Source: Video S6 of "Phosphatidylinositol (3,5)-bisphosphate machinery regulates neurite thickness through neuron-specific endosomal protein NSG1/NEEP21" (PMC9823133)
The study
The authors ask how the signalling lipid PtdIns(3,5)P2, made by the kinase PIKfyve, relates to the neuron-specific endosomal membrane protein NSG1 and to the shape of neurites. They use CAD cells, a mouse neuronal line that grows neurites when serum is withdrawn, and primary mouse neurons.

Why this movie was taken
It is one of three live movies comparing control and PIKfyve-inhibited cells. Living CAD cells express mCherry-NSG1 (red) and GFP-EEA1 (green, early endosome marker); yellow means the two signals overlap. Cells were differentiated for 24 h and treated, here probably with 1.6 µM YM201636; the methods say imaging with inhibitors began 30 min after addition. Single panel, confocal, one frame per 30 s; the printed clock runs from 00:00 to 04:30 (min:s). Scale bar 5 µm.

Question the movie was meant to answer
What do NSG1 vesicles look like under this treatment, and how do they relate to EEA1 endosomes over time?

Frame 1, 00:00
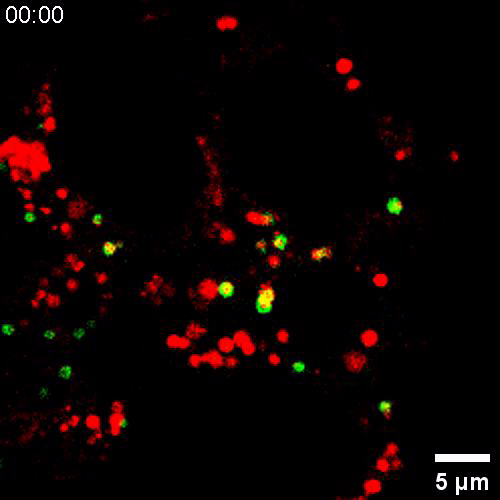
These are differentiated CAD cells, whose endosomes sort membrane proteins after uptake. EEA1 is a cytosolic tether that docks on early endosomes by binding Rab5 and PtdIns3P. NSG1 spans the membrane and, in neurons, passes through early endosomes to lysosomes within a couple of hours (PMC5585371). PIKfyve converts PtdIns3P into PtdIns(3,5)P2, which elsewhere supports membrane fission and endolysosome maturation; blocking it commonly leaves swollen compartments. The movie asks how NSG1 carriers look, and whether they stay with EEA1 endosomes, probably while that kinase is inhibited.

At the outset most NSG1 sits in compartments without EEA1: many rounded bodies, commonly 1–1.6 µm across and often clustered, plus one large aggregate that may be a perinuclear Golgi or endosomal pool. Seen from the EEA1 side the picture is different: about 10 of 16 EEA1 endosomes already contain NSG1. In the central cell, EEA1 rims two bodies with NSG1 inside, as expected for a coat on the cytosolic face around internalised cargo. An NSG1 body abuts one of them, but contact does not show fusion or fission.

Both features fit PIKfyve inhibition. In the companion movie that looks like the DMSO control, NSG1 carriers are smaller and more tubular, and only about 15% of EEA1 endosomes hold NSG1, near chance. These are different cells with different expression and gain, so the comparison is suggestive. EEA1-negative bodies may be late endosomes or lysosomes, which no marker here identifies.

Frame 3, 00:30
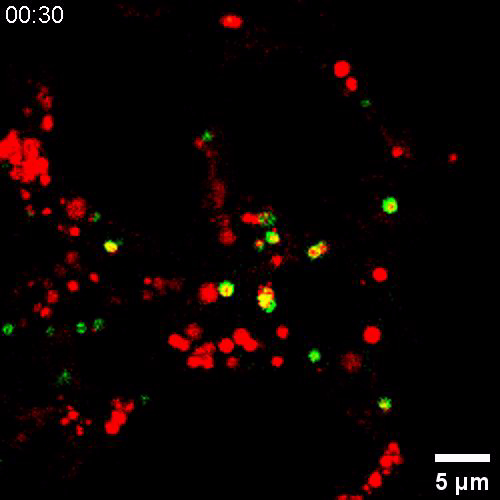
The endosomes jostle but largely keep their identities over these 30 s. The NSG1 body and the EEA1-rimmed endosome touching it stay side by side, with neither EEA1 spreading onto the NSG1 body nor the two merging, so contact here looks like prolonged apposition, perhaps tethering. The neighbouring mixed compartment also persists, its EEA1-rich end turning slightly. Most large NSG1 bodies shift by less than a micrometre and their clusters rearrange, which suggests crowding or loose tethering rather than sustained motor-driven transport.

Some EEA1 endosomes are more mobile: one with little NSG1 probably moved about 1.8 µm, another may have left the lower NSG1 cluster, and two EEA1 rings above the tethered pair close from about 2.4 to 1.7 µm apart, although 30 s gaps make some identities uncertain. EEA1 signals newly seen beside the elongated NSG1 structure and near the outer NSG1 pair could have moved into focus rather than newly recruited EEA1. The outer EEA1 endosome keeps the NSG1 it already had, which shifts from a side patch toward its centre; the endosome has probably turned with its cargo inside.

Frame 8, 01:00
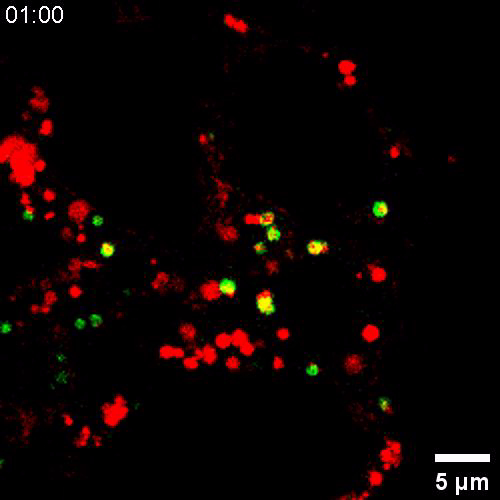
The two endosomal populations remain largely separate, and the stable contact has now lasted through all three frames: the large NSG1 body still abuts its EEA1 endosome without mixing, which strengthens tethering or confinement over imminent fusion. Inside that endosome NSG1 now lies toward one side, leaving a cap with EEA1 but little NSG1; cargo may be segregating into a domain, or the endosome may simply have rotated.

The outer EEA1 endosome keeps its NSG1 core while shifting about 1 µm, so that core is probably real cargo. The EEA1 patch at the end of the elongated NSG1 structure now overlaps NSG1 more, through cargo entry or a focus change.

NSG1 bodies mostly regroup locally. The lower chain packs into a compact clump, probably by clustering, since saturated signal hides whether membranes fused; in the central group, touching bodies partly separate, arguing against wholesale fusion. On the far side of the cell an isolated NSG1 body holds its size near 1.6 µm, while the smaller one beside it lengthens to about 1.8 µm by gaining a side lobe, either a docked vesicle or a protrusion.

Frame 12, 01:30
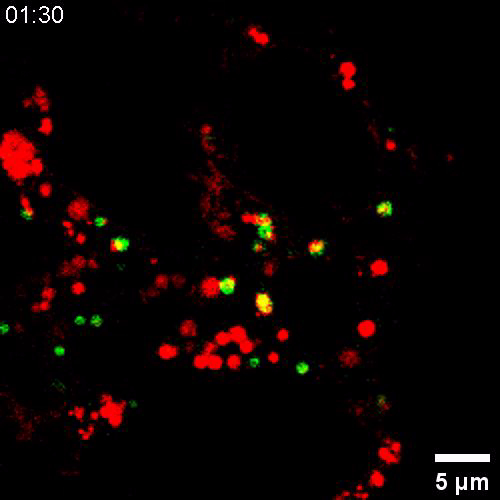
The mixed endosomes keep their cargo while its layout changes, and NSG1 and EEA1 still show no wholesale mixing. In the endosome held against the large NSG1 body, the NSG1-rich side has swung to the opposite edge while contact persists, so turning or lateral movement of a domain is likelier than cargo steadily leaving through one cap. The left mixed endosome, shifted about 1.4 µm, now has NSG1 on one side and EEA1 on the other: possibly sorting within one membrane, or an apposed NSG1 carrier seen from a new angle. The elongated compartment does the reverse, its separate ends giving way to broad overlap, with EEA1 about a third below its starting level. The two EEA1 rings above the tethered pair, 2.4 µm apart at the start, now touch.

The uppermost NSG1 pair travels about 2.4 µm together while the neighbouring pair barely moves, suggesting tethered bodies carried by motors. A single NSG1 body farther along the same rim has begun to creep the opposite way, so movement along this path runs in both directions. The lower-left NSG1 clump loosens, supporting clustering over fusion. One doublet in the central group now looks like a single body, from merging or overlap. A small EEA1 ring sharpens beside that group, probably coming into focus.

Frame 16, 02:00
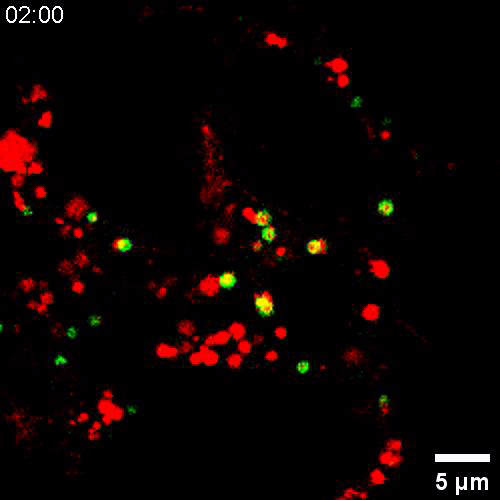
The mixed endosomes keep rearranging without losing either marker, and some of the changes now reverse, which favours turning bodies or mobile domains over one-way cargo export. The elongated compartment, broadly overlapping 30 s ago, again shows an NSG1-rich end opposite an EEA1-rich end. In the mixed endosome to its upper right, the NSG1-rich side has switched to the opposite edge. The tethered endosome still touches its large NSG1 body, now with NSG1 spread more evenly within it.

Above them, the EEA1 complex resolves into two touching rings, each containing NSG1, with an NSG1 body against the upper one, so it is a chain of docked compartments rather than one fused organelle. The far-side NSG1 body with a side lobe now covers nearly twice its starting area, about 1.75 µm across, while its neighbour stays at 1.6 µm; local docking or fusion explains this better than general swelling.

The uppermost NSG1 pair moves another 1.6 µm or so, still joined, supporting motor-driven transport, and the single NSG1 body on the same rim comes about 1 µm the other way. The EEA1 ring beside the central group is gone, probably out of focus.

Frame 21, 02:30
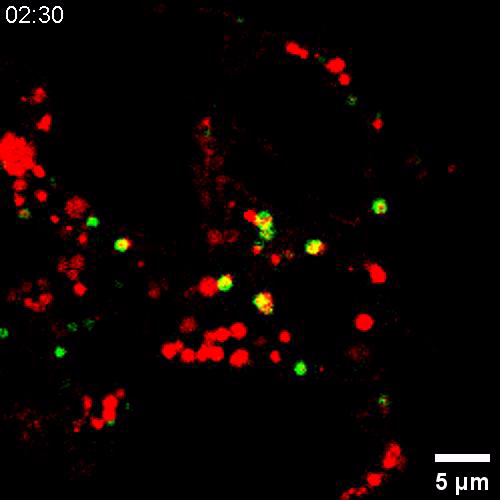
Mixed endosomes keep turning, or shuffling membrane domains, without losing cargo. The left one has swapped sides, NSG1 now facing the opposite way with almost no travel, which favours rotation over export. The tethered endosome keeps both its EEA1 and its NSG1 neighbour, though NSG1 now collects at one edge.

The two docked EEA1 rings draw closer, and the gap between them gives way to a shared zone rich in both markers. They may be starting to fuse, as EEA1 promotes elsewhere, but overlap would look the same. The small mixed body below them keeps the faint EEA1 it has carried since the start, now as an arc over its NSG1.

In the central group, two separate NSG1 bodies of about 1.3 µm are replaced by one of roughly 1.8 µm lying between them. This is a better candidate for fusion than the earlier clumping, if it persists. The enlarged far-side NSG1 body stretches to about 2.2 µm with a short protrusion, a shape that could be a tubule or an attached vesicle.

The uppermost NSG1 pair travels another 2 µm, still joined, toward the neighbouring pair, while the single NSG1 body approaches that pair from the opposite side by about 1.3 µm, so motor transport probably runs both ways along this rim.

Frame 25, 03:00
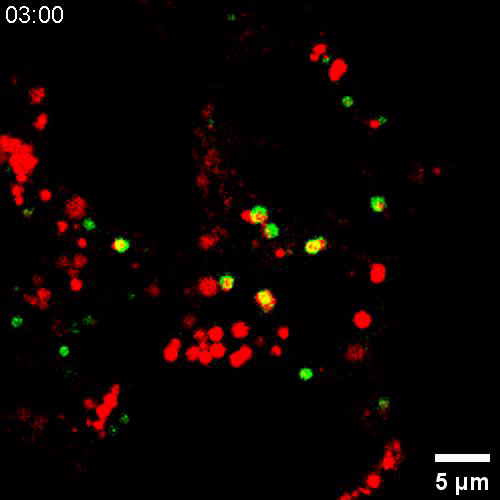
The endosomes separate again where they had seemed to merge, so the system looks dominated by reversible docking rather than fusion. The two EEA1 rings move apart into distinct compartments, each with NSG1 toward one side and a little NSG1 between them; the shared zone was therefore probably overlap. In the central group, the enlarged NSG1 body I proposed as a fusion product now shows two lobes, so that reading does not hold up, although reshaping or a new partner is possible.

The left mixed endosome swaps its NSG1-rich side yet again with almost no travel, which fits turning or mobile domains rather than export. The tethered endosome stays beside its NSG1 body, now with a narrower contact and NSG1 inside an EEA1 rim. The elongated compartment keeps its NSG1 but has drifted down to a little over half its starting EEA1, while EEA1 elsewhere holds steady.

The uppermost NSG1 pair advances nearly 2 µm more and swivels, still joined, beside a small EEA1 endosome, consistent with continued motor transport. Overall, NSG1 bodies remain mostly EEA1-negative. Isolated ones have kept their size for three minutes; the far-side body that grew from 1.3 to over 1.6 µm remains the exception.

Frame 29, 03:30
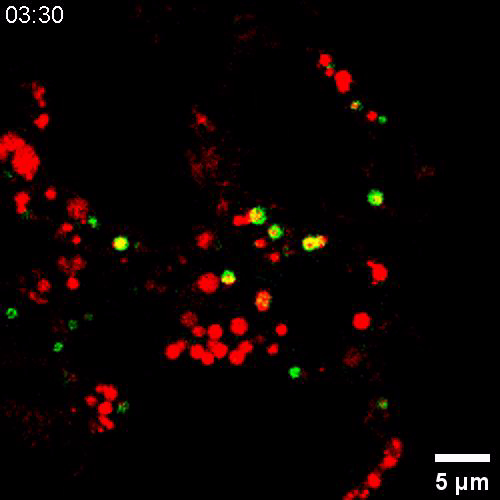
One mixed endosome sheds most of its EEA1 while keeping its cargo. The elongated compartment loses about two-thirds of its remaining EEA1 signal in this interval, falling to under a fifth of its starting level, yet keeps over four-fifths of its NSG1, and EEA1 on other endosomes does not fall. A simple focus change would dim both proteins, so EEA1 release is the likelier reading, as early-to-late maturation requires; an EEA1-rich partner slipping out of the plane remains possible. Rab5-to-Rab7 conversion elsewhere takes only minutes (PMC11914609), which suits this pace, but no Rab is labelled.

Elsewhere docking stays reversible. In the central group, the body that had become two-lobed is now two bodies, which favours overlap or docking, and the lower-left clump resolves into distinct rounded bodies. The two EEA1 rings stay about 2 µm apart, each rimming its own NSG1. The NSG1 body beside the upper ring reaches it through a narrow bridge, perhaps a tubule or a small carrier. The tethered endosome now stands slightly off its large NSG1 body, so that contact is loosening.

The uppermost NSG1 pair and its previously near-stationary neighbours both advance about 1–1.5 µm the same way, while the single NSG1 body still comes toward them, so transport is likelier than drift of the cell.

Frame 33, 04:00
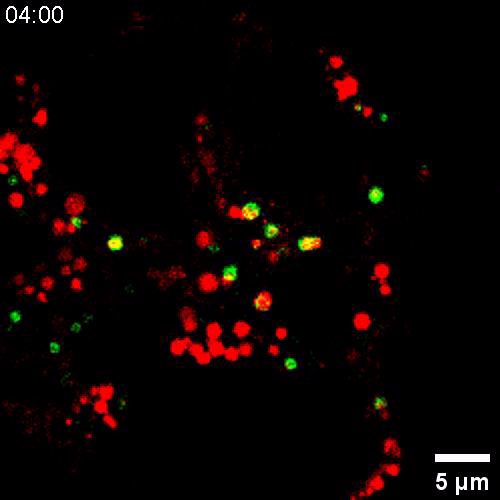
The elongated mixed compartment stays low in EEA1, so its loss is lasting rather than a flicker. Only a faint EEA1 ring remains, about a fifth of the starting signal, on a body that keeps roughly four-fifths of its NSG1, while other EEA1 endosomes stay bright. It now resembles the EEA1-negative NSG1 bodies, as a maturing endosome would.

The tethered endosome has moved farther off, about 2.2 µm centre to centre from its large NSG1 body. EEA1 caps its far side while NSG1 collects on the near side, slightly beyond the EEA1 coat. This could be a cargo domain starting to sort outward, or a small NSG1 carrier lying in the gap. The NSG1 body by the upper EEA1 ring is rounded and abuts it directly, so the narrow bridge was transient. A left-hand EEA1 endosome probably moves about 1.5 µm to sit among NSG1 bodies, with little mixing.

The travelling NSG1 pair comes apart: one body stands alone and the other seems to have joined the neighbouring cluster, which now has three lobes. The large NSG1 aggregate looks lobed, more like packed vesicles than one Golgi mass. On the far side, the enlarged NSG1 body with a small protrusion is replaced by two touching bodies: possible fission, or a docked neighbour letting go.

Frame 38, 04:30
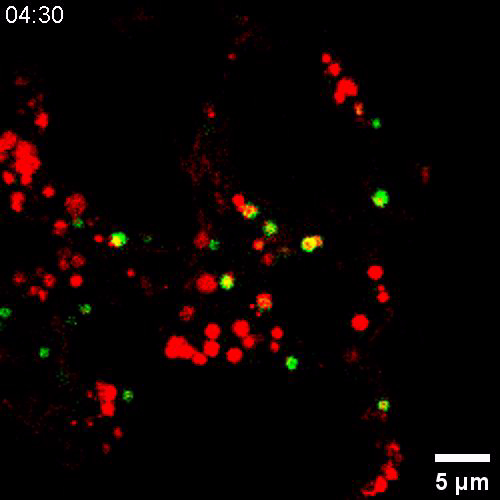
The endosomes end the movie still swapping partners rather than pooling their membranes, and the elongated compartment ends EEA1-poor. It holds about 14% of its first EEA1 signal but nearly 80% of its NSG1, so it has stayed low for three frames, consistent with early-to-late conversion. Two small NSG1 puncta now lie beside it, either budded carriers or arrivals.

The tethered early endosome comes back toward its large NSG1 body but a thin gap remains, so minutes of contact ended without either taking up the other's marker. Its NSG1 now lies mostly within the EEA1 signal, so last interval's cargo outside the coat did not lead to visible export. The left mixed endosome polarises again, with NSG1 reaching past the EEA1 cap toward a small NSG1 body nearly 2 µm away, which could have budded or arrived.

On the upper rim, the single NSG1 body that came the opposite way is no longer seen alone; NSG1 of similar size now overlaps the EEA1 endosome it had neared, so it has probably docked or merged there.

The two touching far-side bodies of 04:00 separate into bodies of about 1.4 and 1.2 µm. Isolated NSG1 bodies never swelled progressively, which fits an enlarged state established before imaging, probably by PIKfyve inhibition.

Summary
Early endosomes receive internalised membrane, hold EEA1 on their cytosolic face, and normally sort cargo or mature. Here most NSG1 sits in large EEA1-negative bodies, commonly 1–1.7 µm across with a few near 2 µm, while about 60% of EEA1 endosomes contain NSG1. The two populations dock repeatedly but rarely pool their markers.

One EEA1 endosome stayed against a large NSG1 body from 00:00 to about 03:00, then loosened from it. Two EEA1 rings approached from 2.4 µm, touched by 01:30, seemed to merge at 02:30, then parted, each keeping NSG1. Mixed endosomes repeatedly changed their NSG1-rich side, suggesting rotation, mobile membrane domains, or small movements between channel scans. The clearest one-way change was in the elongated mixed compartment, which lost about 85% of its EEA1, mostly between 03:00 and 03:30, while keeping nearly 80% of its NSG1.

One NSG1 pair travelled about 10 µm along the rim of a rounded vesicle-free area, probably a nucleus, and came apart beside a neighbouring cluster around 04:00. A single NSG1 body approached the same cluster from the other side. Motors probably moved them. Isolated bodies kept their size; one far-side body grew from 1.3 to about 1.75 µm by 02:00, then resolved into two.

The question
NSG1 vesicles are large, rounded, often clustered and mostly EEA1-negative throughout. Yet EEA1 endosomes hold NSG1 far more often than chance: about 59% against 10% when positions are shifted. In the companion movie that looks like the DMSO control, the figure is about 15%, near chance, and NSG1 carriers are smaller and more tubular. In the one that looks like apilimod, bodies are larger still and about 90% of EEA1 endosomes hold NSG1. So this movie supports NSG1 building up in EEA1 endosomes when PIKfyve is blocked, while most NSG1 still lies beyond them. Elsewhere YM201636 also lengthened the stay of an internalised cargo in EEA1 endosomes (PMC3767827).

It cannot prove the cause: each condition is represented by one field, gain and expression differ, and drug identity is inferred from file order and appearance. Saturated signal, a single focal plane and 30 s gaps also hide small or rapid events. Stable size may mean enlargement was finished, but frequent imaging alone can block swelling under PIKfyve inhibition (PMC8610251).

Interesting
1. Many large NSG1 bodies look filled, whereas a membrane protein on a swollen vacuole's outer membrane should form a ring. NSG1 is reported mainly as a type II protein with a cytosolic N-terminus (PMC5585371). If mCherry sits at that end, as the name suggests, a filled body implies NSG1 on intralumenal vesicles. Confidence is low to moderate because saturation can fill rings. Lower-gain super-resolution, electron microscopy and LAMP1 labelling would test this.

2. The elongated mixed compartment lost EEA1 but not NSG1 and stayed EEA1-poor for three frames, while total EEA1 on other endosomes rose slightly. Early-to-late conversion may therefore continue on some endosomes despite the drug. An EEA1-rich partner leaving the focal plane is the main alternative. Confidence is moderate for the loss, low for conversion; fast z-stacks with Rab5 and Rab7 would test it.

3. The travelling NSG1 pair averaged roughly 0.07 µm/s between 01:00 and 03:00, slow beside typical motor runs, while a single body crept the other way along the same rim. Pauses, or drag on large tethered cargo, could explain the speed. The opposed movement rules out drift, but its mechanism is not shown. Faster imaging with nocodazole or dynein inhibition would test it.

